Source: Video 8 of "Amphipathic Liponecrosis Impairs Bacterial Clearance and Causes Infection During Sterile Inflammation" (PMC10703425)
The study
The authors use patient samples, rodents and cultured cells to ask how fatty acids not bound to albumin act on immune cells and on the handling of bacteria in acute pancreatitis, a disease that starts sterile.

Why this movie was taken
It is the linoleic acid condition of a confocal series on J774A.1 mouse macrophages offered E. coli. Video 7 is the control without fatty acid; in Video 9 albumin is added later. Cells are loaded with LysoTracker (green, acidic compartments such as lysosomes). The first image is before linoleic acid with a coumarin tracer (LA-Coumarin) is added; its colour is not stated, but is probably the blue in the frames. pHrodo Red E. coli (red, brighter in acidic surroundings) come into view about 18 min after LA-Coumarin. Fluorescence is laid over a transmitted-light image in a single panel. One image every 2 min. The clock reads 00:00 at first and 30:00 at last; the paper calls the series 90 min and there are about 50 distinct images, so the clock may omit the hour (unsure). Scale bar 20 µm.

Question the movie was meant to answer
Do macrophages exposed to unbound linoleic acid take up E. coli, and what happens to the LysoTracker and LA-Coumarin signals over time?

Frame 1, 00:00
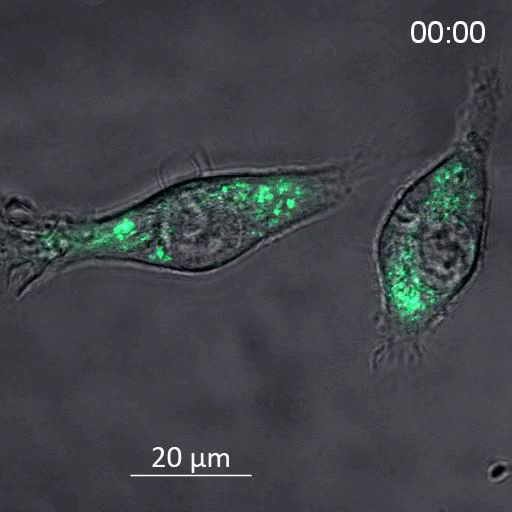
Two J774A.1 macrophages sit at rest with a charged lysosomal system, before linoleic acid or bacteria reach them. Macrophages normally bind bacteria through surface receptors, wrap them in actin-driven membrane and fuse the resulting phagosome with lysosomes. The V-ATPase spends ATP to pump protons into these compartments, and the low pH supports the enzymes that degrade the cargo. LysoTracker, a weak base, is trapped where protons accumulate, so its bright puncta on either side of each nucleus, densest in one cluster of the right-hand cell, report acidic lysosomes and late endosomes. The nuclei exclude it, and both cells have intact, smooth outlines. They are spread and elongated, with ruffled or finely branched ends that suggest working actin and adhesion.

The experiment asks whether this machinery survives linoleic acid that albumin is not holding. Free fatty acid can partition into membranes, and in other cells it can impair mitochondria and make membranes leaky; either could cost the lysosomes their proton gradient. Lost LysoTracker signal would therefore mean lost acidity or damaged lysosomes, though bleaching needs the control movie to exclude. Dim pHrodo bacteria could likewise mean failed uptake or uptake without acidification. Neither LA-Coumarin nor pHrodo E. coli is evident yet, so this is the baseline.

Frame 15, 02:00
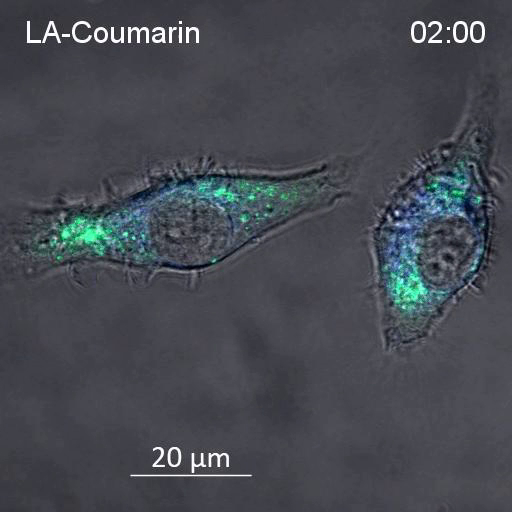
Linoleic acid is already inside both macrophages within one frame of its addition, while their lysosomes still hold acid. The signal that is probably LA-Coumarin fills the cytoplasm around each nucleus and traces part of the nuclear rim but spares the interior, as expected if the lipid enters internal membranes such as ER and mitochondria. Unbound fatty acids can cross the plasma membrane within seconds by flipping between leaflets, helped in macrophages by carriers such as CD36; the coumarin tag may alter its routing. The right-hand cell has more of it, partly on granules that could be mitochondria or early lipid droplets.

LysoTracker puncta remain bright, so there is no general loss of acidity yet. In the left-hand cell they have regrouped, with the main cluster farther from the nucleus and a few ring-like vesicles that may be swollen. Fine projections now fringe both cells, and the right-hand cell's lower fringe has gone, suggesting actin remodelling or slight retraction, although a focus shift could contribute.

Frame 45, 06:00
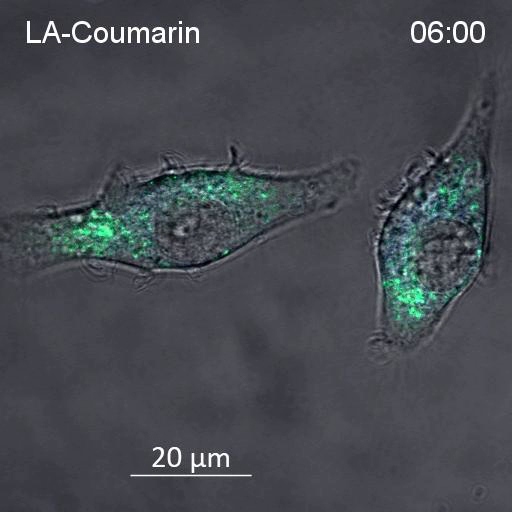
The macrophages keep their acid stores and a mobile surface, but the probable LA-Coumarin signal is already falling. Most of the drop comes by 04:00, when the nuclear rim fades in the left-hand cell, while the right-hand cell keeps a weaker cytoplasmic signal. The fatty acid need not have left: cells normally esterify linoleate into phospholipids and triglyceride or oxidise it, and the tag could also be redistributed, exported or bleached.

LysoTracker still marks clusters in both cells, though the left-hand cell's main cluster is looser and less intense and its larger vesicles are harder to find. That fits lysosome movement or slight loss of acidity, but bleaching or a focus shift could do the same.

Fewer, thicker, curled projections replace the fine fringe, and the left-hand cell's thin end becomes a blunt process. Actin is probably still remodelling. New projections at the right-hand cell's lower end, ending in a small loop or bleb, weaken my earlier suggestion of retraction there.

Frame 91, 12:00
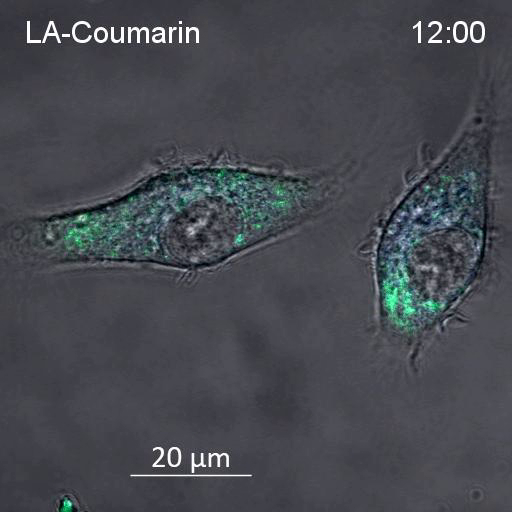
Both macrophages are now losing bright acidic vesicles, the left-hand cell first and more visibly. Its main LysoTracker cluster loosens and dims by 08:00, and by 12:00 only scattered puncta remain. The right-hand cell's densest cluster stays bright and spreads along the base of the nucleus, but its puncta on the opposite side become sparse, and its total signal has fallen by about a quarter since 04:00, against about a third in the left-hand cell. The losses are close enough that bleaching could account for much of both; the early break-up of the left-hand cluster alone points to lysosome dispersal or partial loss of the proton gradient.

The probable LA-Coumarin signal has levelled off and stays stronger in the right-hand cell, in granular cytoplasm beside the nucleus. Total lipid load therefore does not simply predict acid loss here.

The left-hand cell's ends narrow and fade, suggesting mild retraction. The right-hand cell's loop was transient, and its projections keep turning over, so actin probably still works. No pHrodo bacteria are evident.

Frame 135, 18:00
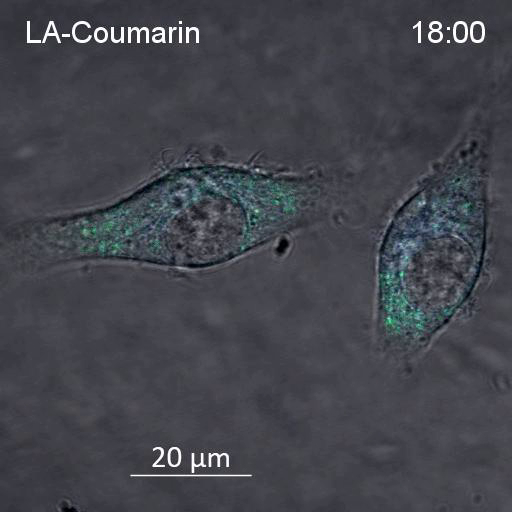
The right-hand macrophage now loses its bright acidic cluster as its neighbour did, so the gap between them at 12:00 was mostly a delay. Its dense LysoTracker cluster is still strong at 14:00, shrinks by 16:00 and is a scatter of small, weak puncta by 18:00; the left-hand cell's puncta also dim. In both cells less than half of the early signal remains. Linoleate could be making lysosomal membranes proton-leaky or starving the V-ATPase of ATP, which would let the trapped dye escape. Bleaching remains possible, and a softer focus at 18:00 probably exaggerates the last step.

The probable LA-Coumarin signal persists beside the right-hand nucleus, weaker at the end. Dark vesicles, possibly lipid droplets or vacuoles, now line that cell's narrowing upper process, and its lower projections diminish, suggesting mild retraction. Both cells keep continuous outlines, with no sign of gross rupture. No pHrodo signal is evident, so uptake cannot yet be judged.

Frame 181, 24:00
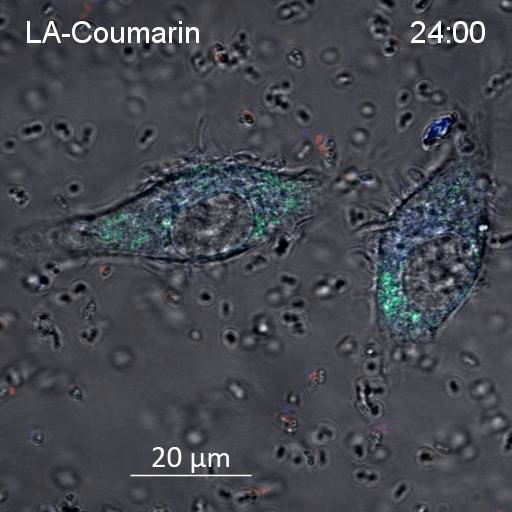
E. coli have now reached the macrophages, which respond at their surface, but neither cell has clearly internalised any. Bacteria drift in sparsely and out of focus at 20:00 and crowd around both cells by 24:00. The few weak pHrodo signals lie outside the cells, as expected from the dye's residual fluorescence near neutral pH. Fine projections multiply along both outlines, and some of the right-hand cell's reach toward nearby bacteria. They could be filopodia probing after receptor contact, though retraction fibres look similar; the left-hand cell's tapering process does draw in and thin.

The right-hand cell's LysoTracker cluster looks compact and somewhat brighter again beside the nucleus as focus sharpens, but the cell does not recover its acid store: its total signal stays near two-fifths of the early level. Lysosome regrouping or focus explains this better than reacidification. The left-hand cell's puncta stay weak and scattered, at about a third of their early signal.

Probable LA-Coumarin strengthens in both cytoplasms by 24:00, perhaps through continued uptake or sharper focus. An intensely labelled extracellular body near the right-hand cell's upper process may be lipid-coated bacteria or a fatty acid aggregate.

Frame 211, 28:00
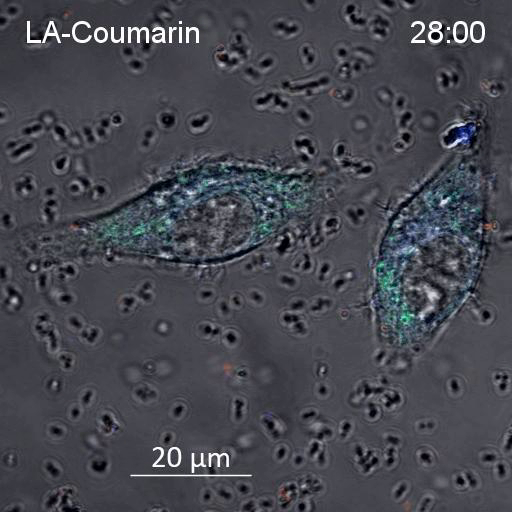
The macrophages are catching E. coli at their surface, but convincing uptake into acidic compartments has still not begun. Bacteria have settled into the cells' focal plane, so contact is now frequent. One sits at the tip of a projection on the right-hand cell's lower flank, as if tethered by a filopodium. Weak pHrodo signals touch that cell's outer edge and the left-hand cell's tapering end. A faint pHrodo ring within the right-hand cell's lower margin could be an early phagosome, or a bacterium lying above or below the cell.

The right-hand cell's LysoTracker cluster loosens by 26:00 and is thinner and patchier by 28:00, while the left-hand cell's puncta stay weak. Focus is at least as sharp as before, so this continues the slow decline; lysosomes may be dispersing or leaking protons, with bleaching still possible.

Probable LA-Coumarin persists in both cytoplasms. The intensely labelled body now abuts the right-hand cell's upper process, probably adhering without being engulfed. Fewer long projections remain on that cell, yet both outlines stay continuous.

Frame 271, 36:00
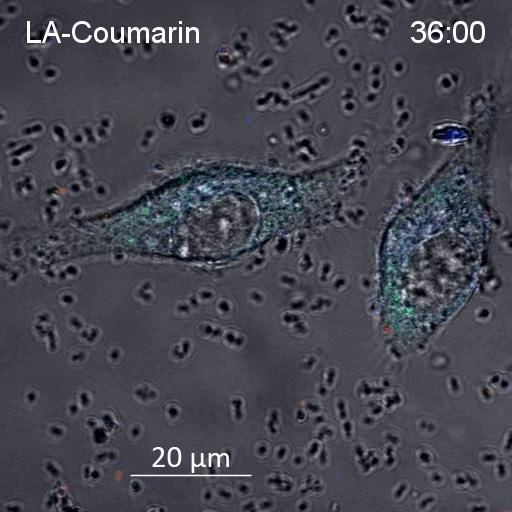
The left-hand macrophage is spreading toward bacteria rather than retracting. A thin sheet grows from its blunt end by 30:00, and E. coli collect along its edge from 32:00. Bacteria also lie on the other end's thin extension. Actin-driven protrusion and adhesion therefore still seem to work, which corrects my reading of sustained retraction there.

Binding has outpaced visible acidic uptake. The pHrodo spot at the right-hand cell's lower margin strengthens by 32:00 and persists, making it the best candidate for an early phagosome, though it could still be surface-bound. Another at that cell's upper flank appears at 34:00 and dims, and the bacterium I thought tethered has not been drawn in.

LysoTracker weakens further in both cells, leaving small puncta, consistent with gradual acid loss, although bleaching could contribute. Probable LA-Coumarin persists and speckles the right-hand cell's edge, perhaps as lipid on membrane or bacteria. The intensely labelled body turns without being engulfed; its compact shape favours a fatty acid aggregate.

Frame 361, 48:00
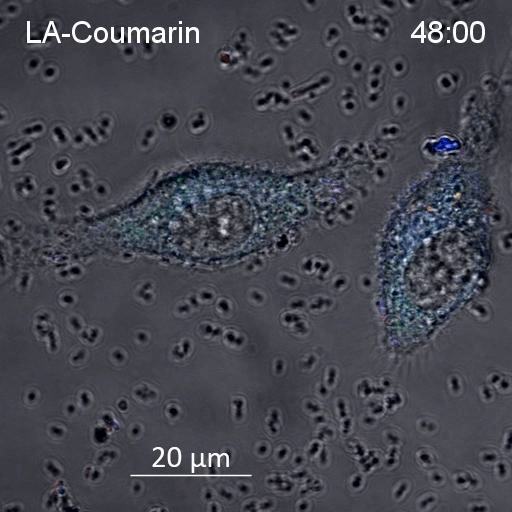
The right-hand macrophage now gives the first convincing evidence of uptake. A pHrodo signal at its upper flank reappears at the edge by 38:00, brightens nearly threefold by 46:00 and comes to lie just inside the cytoplasm, shifting by only 1–2 µm. Another is first seen already inside the opposite side at 40:00; it brightens by 42:00, then moves almost 3 µm inward while dimming. Brightening inside the cell fits phagosomes that close and acidify, and the inward drift fits transport along microtubules toward the nucleus. The inner one's hue suggests overlap with LysoTracker, as expected if it meets acidic vesicles. By 48:00 both signals are small and dim, so the phagosomes may have left focus or lost acidity. The lower-margin spot fades by about 42:00, so it was probably not the lasting phagosome I favoured.

LysoTracker meanwhile falls to a faint haze in both cells, and the right-hand cell's cluster is nearly gone, while probable LA-Coumarin persists. Acid storage may therefore be failing even as some engulfment works, though bleaching remains possible. The left-hand cell still holds bacteria at its ends without clear acidic uptake.

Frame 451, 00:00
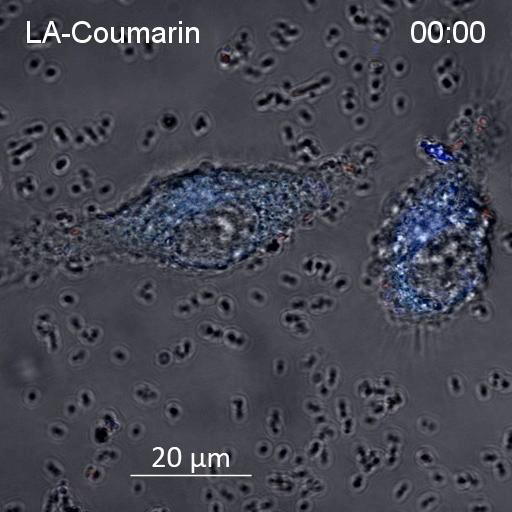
The right-hand macrophage passes from handling bacteria to apparent injury as the clock completes its first hour. Its lower end draws up from about 54:00, leaving fine retraction fibres; its margin roughens by 56:00, and rounded blebs line it from about 58:00 as the body becomes compact. Blebs form where membrane detaches from the actin cortex under contractile pressure; ATP loss or calcium entry caused by linoleate could be responsible, though the outline still shows no gross rupture.

Its two internal pHrodo signals weaken and are lost by about 56:00, so the uptake was not followed by lasting visible acidification. The phagosomes may have leaked protons or left focus. LysoTracker's remaining haze fades further in both cells.

Probable LA-Coumarin starts to rise again in both cells by about 50:00, before blebs are visible, and gains more than half by the hour. It is strongest beside the right-hand nucleus; the left-hand cell starts lower but gains at least as much in proportion while still spread, so crowding of membranes in a thickening cell cannot be the whole cause. Renewed lipid entry or a change in the tag's surroundings could contribute. The left-hand cell holds pHrodo bacteria at its edges but shows no clear internal signal.

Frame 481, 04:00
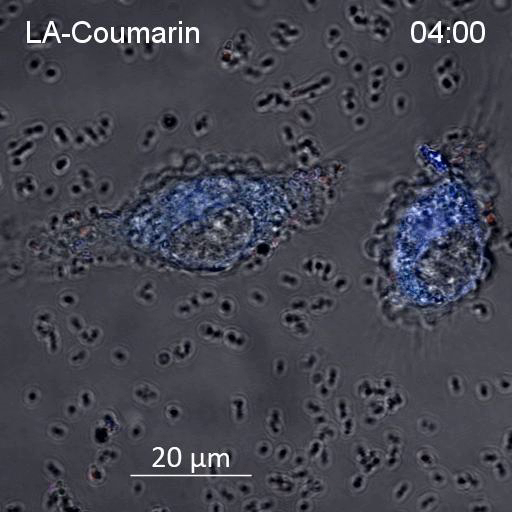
The injury now involves both macrophages, so the left-hand cell's spread state an interval ago was a delay rather than protection. A few blebs lift from its upper margin by 02:00 and line most of that side by 04:00, while its body shortens and its ends draw in. The right-hand cell's blebs enlarge around a shrinking core, leaving faint retraction fibres. Blebbing in both cells points to a shared failure of cortex and adhesion, probably from lipid-disturbed membranes, ATP loss or calcium entry.

The blebs hold almost no probable LA-Coumarin, as expected if they are fluid-filled pockets without organelles. The signal instead intensifies around both nuclei and sharpens along the nuclear rim, suggesting lipid in ER and nuclear envelope. Crowded membranes or further entry through a leakier surface could explain the rise.

LysoTracker does not recover, and pHrodo bacteria, including a brighter one on the right-hand cell's flank, remain at the margins without clear new uptake. Neither cell has visibly burst.

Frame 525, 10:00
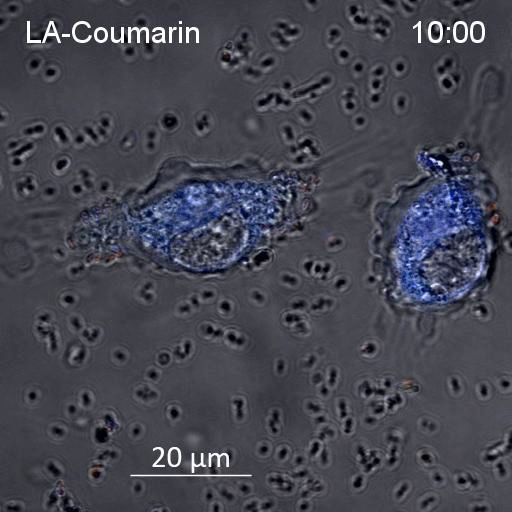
Membrane detachment deepens in both macrophages as separate blebs give way to broad, clear pockets. Along the left-hand cell's upper margin they begin merging by 08:00 and form one lifted, wavy veil by 10:00, while the right-hand cell gains a continuous scalloped one. This suggests that the membrane has separated from the actin cortex over long stretches and that water is entering, probably because ATP loss or leak undermines ion control. A healthy bleb stops growing within half a minute, rebuilds its cortex and retracts over 1–2 min [PMC4632591]; these pockets persist and widen.

The left-hand cell's tapering end draws in steadily, at roughly 1 µm per minute, dragging its attached bacteria along. Faint thin-walled loops near both cells may be swollen retraction fibres or shed membrane.

Probable LA-Coumarin strengthens further in both cytoplasms, still largely absent from the pockets, so organelles remain confined around the nuclei. LysoTracker stays lost, and pHrodo bacteria remain at the margins. Neither cell shows clear rupture, although a small membrane leak would be invisible here.

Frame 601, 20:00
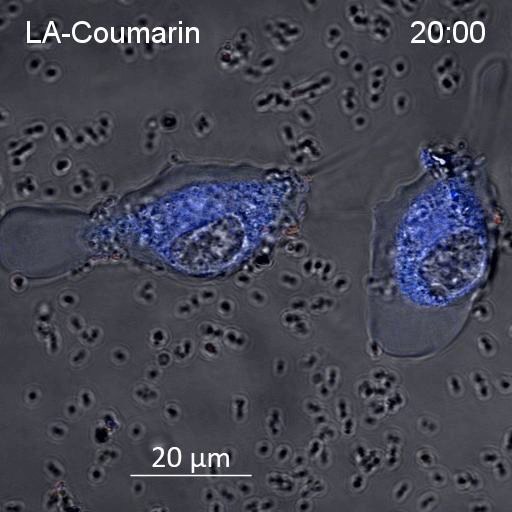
Both macrophages go from membrane detachment to ballooning, the swelling typical of lytic (oncotic or pyroptotic) death. The right-hand cell pushes out a clear sac at its lower end, faint at 12:00 and plain by 14:00, which widens and joins its side pocket under one smooth membrane. The left-hand cell follows at 16:00: a rounded sac beyond its tapered end meets the body by 18:00 and reaches over 10 µm across. Two of the faint loops I called swollen fibres or shed membrane lie where these sacs grow, so they were probably early balloons; a third, off the right-hand cell's upper process, remains a narrow tube.

Smooth, taut outlines suggest water entering as ions leak in while proteins stay trapped, stretching membrane freed from its cortex. Linoleate damage or ATP loss could do this. Bacterial LPS triggering gasdermin pores is an alternative, but control macrophages given E. coli without fatty acid do not balloon. In macrophages dying by pyroptosis or necroptosis, balloon-like protrusions appear as the membrane loses integrity [PMC6294780], so tense sacs do not exclude pores.

Probable LA-Coumarin keeps rising around the nuclei until about 18:00, then levels off, with at most a trace in the sacs. LysoTracker does not recover, and pHrodo bacteria stay at the margins.

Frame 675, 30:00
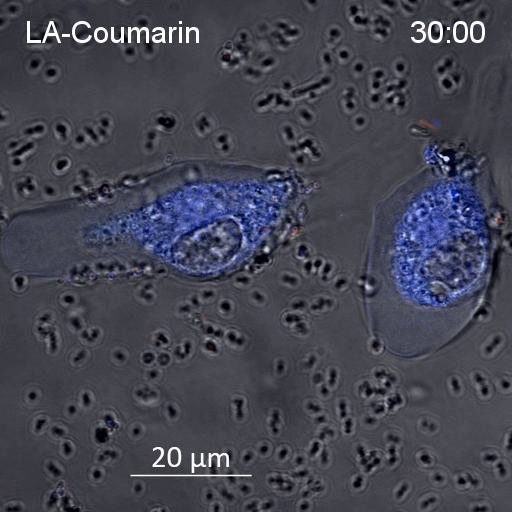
Ballooning finishes joining up in both macrophages, with little sign of further net inflation. In the left-hand cell, the waist between body and sac opens, most obviously between 24:00 and 26:00, so the sac and upper veil share one envelope. Bacteria pinned at the waist move outward with the membrane and line both edges, showing that they were attached to it rather than engulfed. The tapered cytoplasm now hangs free inside. The right-hand cell's scalloped side smooths into a taut curve, consistent with fluid pressure on membrane that has lost its cortical anchorage.

Probable LA-Coumarin remains around both nuclei, with a slight haze in the pockets. The nuclei change little in this interval and do not fragment, but their outlines are smaller than at 36 min, by about a fifth in the right-hand cell and about two-fifths in the left, perhaps through condensation or a different optical section. Intact, shrunken nuclei inside ballooned membrane favour lytic injury over classical apoptosis, but do not prove death.

LysoTracker never recovers, and no lasting acidic E. coli signal remains inside. These cells bound bacteria and perhaps briefly engulfed some before failing. Control macrophages without fatty acid keep their LysoTracker and gather many pHrodo bacteria over the same 90 min, which points to linoleate, although each movie is a single field.

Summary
A macrophage needs a flexible actin cortex to capture bacteria and proton-pumping lysosomes to acidify them; here both systems fail, acidity first. (After 58:00 the clock restarts, so I add an hour.) At 00:00, two spread cells hold bright LysoTracker-filled compartments. Signal that is probably LA-Coumarin is inside by 2 min. LysoTracker then falls steadily in both cells, faster in the left-hand one: down by a quarter to a third by 12 min, by more than half by 18 and by 70% or more by 36, without real recovery.

E. coli crowd the cells by 24 min. The macrophages still extend projections and bind bacteria, and the right-hand one apparently engulfs a few at 40–48 min, but those pHrodo signals are lost by about 56. LysoTracker is then almost gone.

The right-hand cell retracts from 54 min and blebs from about 58, the other from 62. By 64–90 min, membrane lifts off both cells and fuses into fluid-filled balloons around cytoplasm rich in LA-Coumarin. The likely cause is lipid damage or ATP loss that weakens cortex and ion control. A companion movie shows mitochondria of these cells losing potential within about two minutes of LA-Coumarin, and unbound linoleate does the same in endothelial cells [PMC9045865].

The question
Largely answered, with help from the control movies. The macrophages bind E. coli readily but take up few, if any. The best evidence is pHrodo signal brightening inside the right-hand cell at 40–46 min, and it does not last; by 90 min bacteria line the lifted membrane instead. Unacidified bacteria inside would be hard to see.

LysoTracker falls from bright (00:00) to weak (36:00) to absent (64 and 90 min). In the movie without fatty acid, imaged as often, cells keep LysoTracker for 90 min, gather many pHrodo bacteria and never balloon. That argues against bleaching as the main cause, though laser settings are unknown, and points to linoleate. When albumin is added ten minutes after linoleate, LA-Coumarin is gone by the next image and cells fill with pHrodo bacteria without ballooning, but their LysoTracker still fades. LysoTracker loss alone therefore does not rule out uptake; those cells, however, met bacteria before linoleate.

Probable LA-Coumarin peaks at 2 min, loses over half by 4, stays at a low plateau, then climbs from about 50 min, most steeply at 60–78, and levels off at two to four times its first peak. Each condition is one field, with only two cells here.

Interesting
1. Probable LA-Coumarin climbs a second time, beginning several minutes before blebs are clear. A leakier membrane may admit more lipid, or altered pH or reduced quenching may brighten the hydroxycoumarin tag; crowding may add later. The rise is clear, its cause uncertain. Test it with coumarin alone, lipid extraction and a membrane-impermeant dye imaged together.

2. Both cells balloon within minutes of each other, while organelles stay around the nucleus. The nuclei are a fifth to two-fifths smaller at 90 min than at 36, but do not fragment. This favours lytic over apoptotic injury, with moderate confidence. In pyroptotic macrophages LysoTracker fades only 6–9 min before rupture [PMC6294780]; here it is fading some 40 min before blebs and before bacteria arrive, which favours direct lipid toxicity. Gasdermin D knockout, osmoprotectants, propidium iodide and linoleate without bacteria would separate the two.

3. A compact, intensely labelled body sits beside the right-hand cell's upper process from 24 min, touches it by 28 and remains there, irregular, at 90. Its labelled area shrinks after 58 min as the cell brightens. It may be a fatty acid aggregate delivering a local dose, although a lipid-coated bacterial clump is possible, and turning or focus could explain the shrinkage; confidence is low. Light scattering, DNA staining and filtered linoleate could test this.

